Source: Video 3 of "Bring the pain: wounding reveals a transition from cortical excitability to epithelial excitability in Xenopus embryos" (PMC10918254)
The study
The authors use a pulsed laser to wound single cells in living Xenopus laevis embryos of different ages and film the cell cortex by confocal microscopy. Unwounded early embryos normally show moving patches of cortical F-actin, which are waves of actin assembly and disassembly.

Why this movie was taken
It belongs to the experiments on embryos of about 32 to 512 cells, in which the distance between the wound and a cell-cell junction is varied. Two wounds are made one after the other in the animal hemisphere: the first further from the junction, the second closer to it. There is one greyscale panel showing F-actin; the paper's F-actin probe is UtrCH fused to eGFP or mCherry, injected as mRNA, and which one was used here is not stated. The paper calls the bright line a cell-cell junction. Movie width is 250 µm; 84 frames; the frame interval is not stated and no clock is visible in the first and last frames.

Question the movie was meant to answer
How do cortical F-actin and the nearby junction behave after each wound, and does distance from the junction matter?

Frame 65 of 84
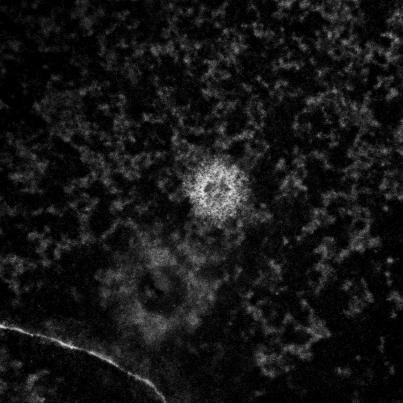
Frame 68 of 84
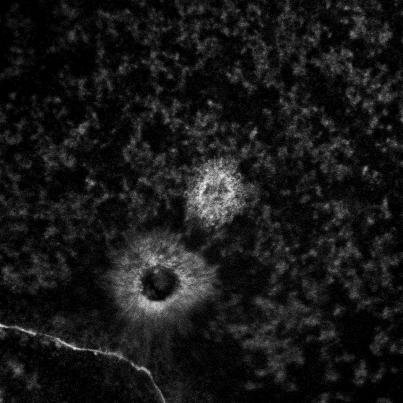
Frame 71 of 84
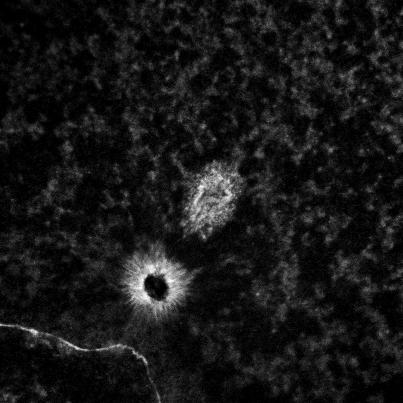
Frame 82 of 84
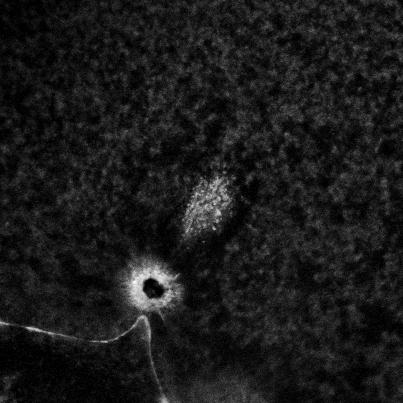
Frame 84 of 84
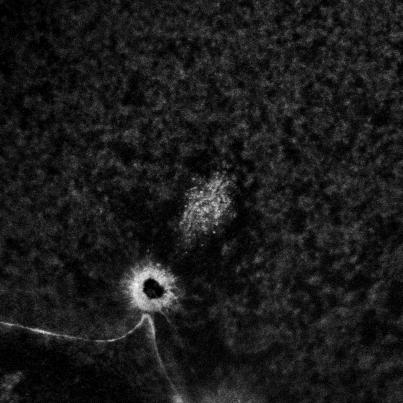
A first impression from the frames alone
The second wound stops closing while its array keeps drawing the junction in. The hole stalls at about 13 µm and becomes angular while the junction hump advances into a peak only 2-4 µm from the array and surrounding cortex still flows in. The first wound closed from a similar hole size within a few frames. Contraction therefore seems to be spent on moving the boundary instead of shrinking the hole. Possible causes are junction resistance, loss of F-actin from the array (its signal falls), a limited cortex supply on the junction side, or a larger wound. The combination of continued inflow and a static hole is more informative than deformation alone.

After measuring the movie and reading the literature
Second frog-cell wound stops closing, remains open
In one filmed frog embryo cell, a larger laser wound near a cell boundary stopped shrinking about 11 frames after the laser and stayed open while the boundary was still drawn in, but with only one wound of each kind the film cannot say whether wound size, the boundary or the state of the cell caused it.

The test that would settle the cause, a size-matched wound far from a junction, does not exist in these movies. There is one junction-near wound and one junction-far wound, and they differ in size, order and cell state.

What is seen: the second wound is made at about frame 62. Its hole shrinks from about 33 to 13 µm by frame 73 and then stays at 12.5-12.8 µm to the end, at thresholds 40-100. Meanwhile the junction's nearest point moves from 35.0 to 18.5 µm from the wound centre, and cortex 25-40 µm out flows in at about 1.1 µm per frame, while flow in the array is near zero. The first wound went from 14 to 5.7 µm in three frames, so the reader's contrast holds.

Whether contraction is spent on the boundary instead of the hole cannot be told. Against it, pulling and closing happen together, the junction moves faster while the hole is closing (2.35 against about 1.65 µm per frame), and the stall starts with the junction 36.7 µm from the centre. For it, the edge facing the junction nearly stops by frames 70-71 while the edge facing wound 1 closes on to 73, and later the junction-side edge creeps slightly outward. The left edge, however, also stops early.

The most economical account is size and timing, at about 40%. Both holes have nearly finished changing about 11 frames after the laser, and the second lost as much diameter as the first but began about 1.6 times wider. This is weakened by three results. Wound 1 stopped because it was nearly closed. At equal age its array was still contracting (0.54 against 0.09 µm per frame). And outer inflow was higher for wound 2 (1.16 against 0.68). Cell state is a further confounder: before the second laser, distant F-actin fell by about a third, the first array widened, and the junction retreated on one ray.

The paper shows the stall without discussing it in the passages read. Figure 3A' has an unchanged hole, and the kymograph shows a near-constant band that I estimate runs about five minutes past the movie, while the junction merges. Merging into a hybrid ring is reported, citing Clark 2009, which I could not open. The supplementary images show other experiments.

For reuse: Movie 2 is the same event as wound 1, not a replicate, and stated movie widths imply pixel sizes differing 2.5-fold for the same images, so micrometre values are provisional. F-actin loss at the rim is inference.

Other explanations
1. Junction attachment resists closure or takes up contraction (first reader): about 25%. For: junction-side edge arrests first and then creeps outward; W2 array contraction ends earlier than W1's at matched age; the junction keeps advancing. Against: pulling and closing occur together, and the junction moves faster during closure (2.35 µm/frame, f66-72) than in the stall (about 1.65, f73-84); the stall starts with the junction still 36.7 µm from the centre; the left edge, not facing the tip, stops as early; the long axis is about 66 degrees from the tip. Deciding test (cutting the bridge) cannot be run.
2. Changed cell state before wound 2 (cell-cycle phase, focus, or after-effect of W1): about 20%. For: distant F-actin falls from 25.8 (f52) to 17.9 (f60), the W1 array widens from 20 to 26 px, and on the straight-down ray the junction recedes 73 to 82 px, all before W2. Against: W2 array reaches similar integrated signal. No cell-cycle marker.
3. Competition from the W1 remnant: about 5%. For: hole narrowest along the W1-W2 axis. Against: the W1-side edge is the one that keeps closing, and the remnant yields towards W2.
4. Imaging artefact: about 3%. Against: sharp edges, open hole in the paper's figure. Focus is not independently tested.
Remainder: combinations or unknown.

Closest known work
Nearest opened: PMC10918254 (source, opened). Same wound; figures show the constant W2 hole and junction merging. Left as new: only the measurement (plateau at f73, persistent outer inflow, order of edge arrest) and that it goes unremarked in the passages read.
PMC9497110 (review, opened): ring closure by contraction plus treadmilling with disassembly at the outer edge, compatible with inflow against a static rim; E-cadherin knockdown gives over-expanded, slower-closing wounds in Drosophila. No junction-linked stall in the passages read.
Clark et al. 2009 (not opened; not found in searches 12, 19, 33; known through): hybrid rings for nearly all wounds within about 25 µm of junctions. Whether it reports slow or stalled holes is unchecked, so absence from print is not claimed.
PMC13762749 (abstract only): size-dependent repair in C. elegans epidermis.
PMC8156316 (abstract only): wounds in the furrow of dividing cells; different geometry.

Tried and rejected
- My first draft compared array flow in the two wounds at unequal ages (W1 f35-42 with W2 f73-78) and called it equal. At equal age it differs, 0.54 against 0.09; corrected, and it counts against my reading.
- 'Static on all sides', also in the draft, was withdrawn after the sector test.
- First W1 segmentation failed at f22-23; replaced by radial half-rise. Threshold 120 leaked.
- Ridge-component tracking lost the junction tip; replaced by a least-cost path.
- Movie 2 as a replicate: same wound.
- Loss of F-actin from the array as cause: integrated signal flat.
- W1-W2 line kymograph did not align with Figure 3B; rays at several angles suggested the kink as the tip passing at f80-84.

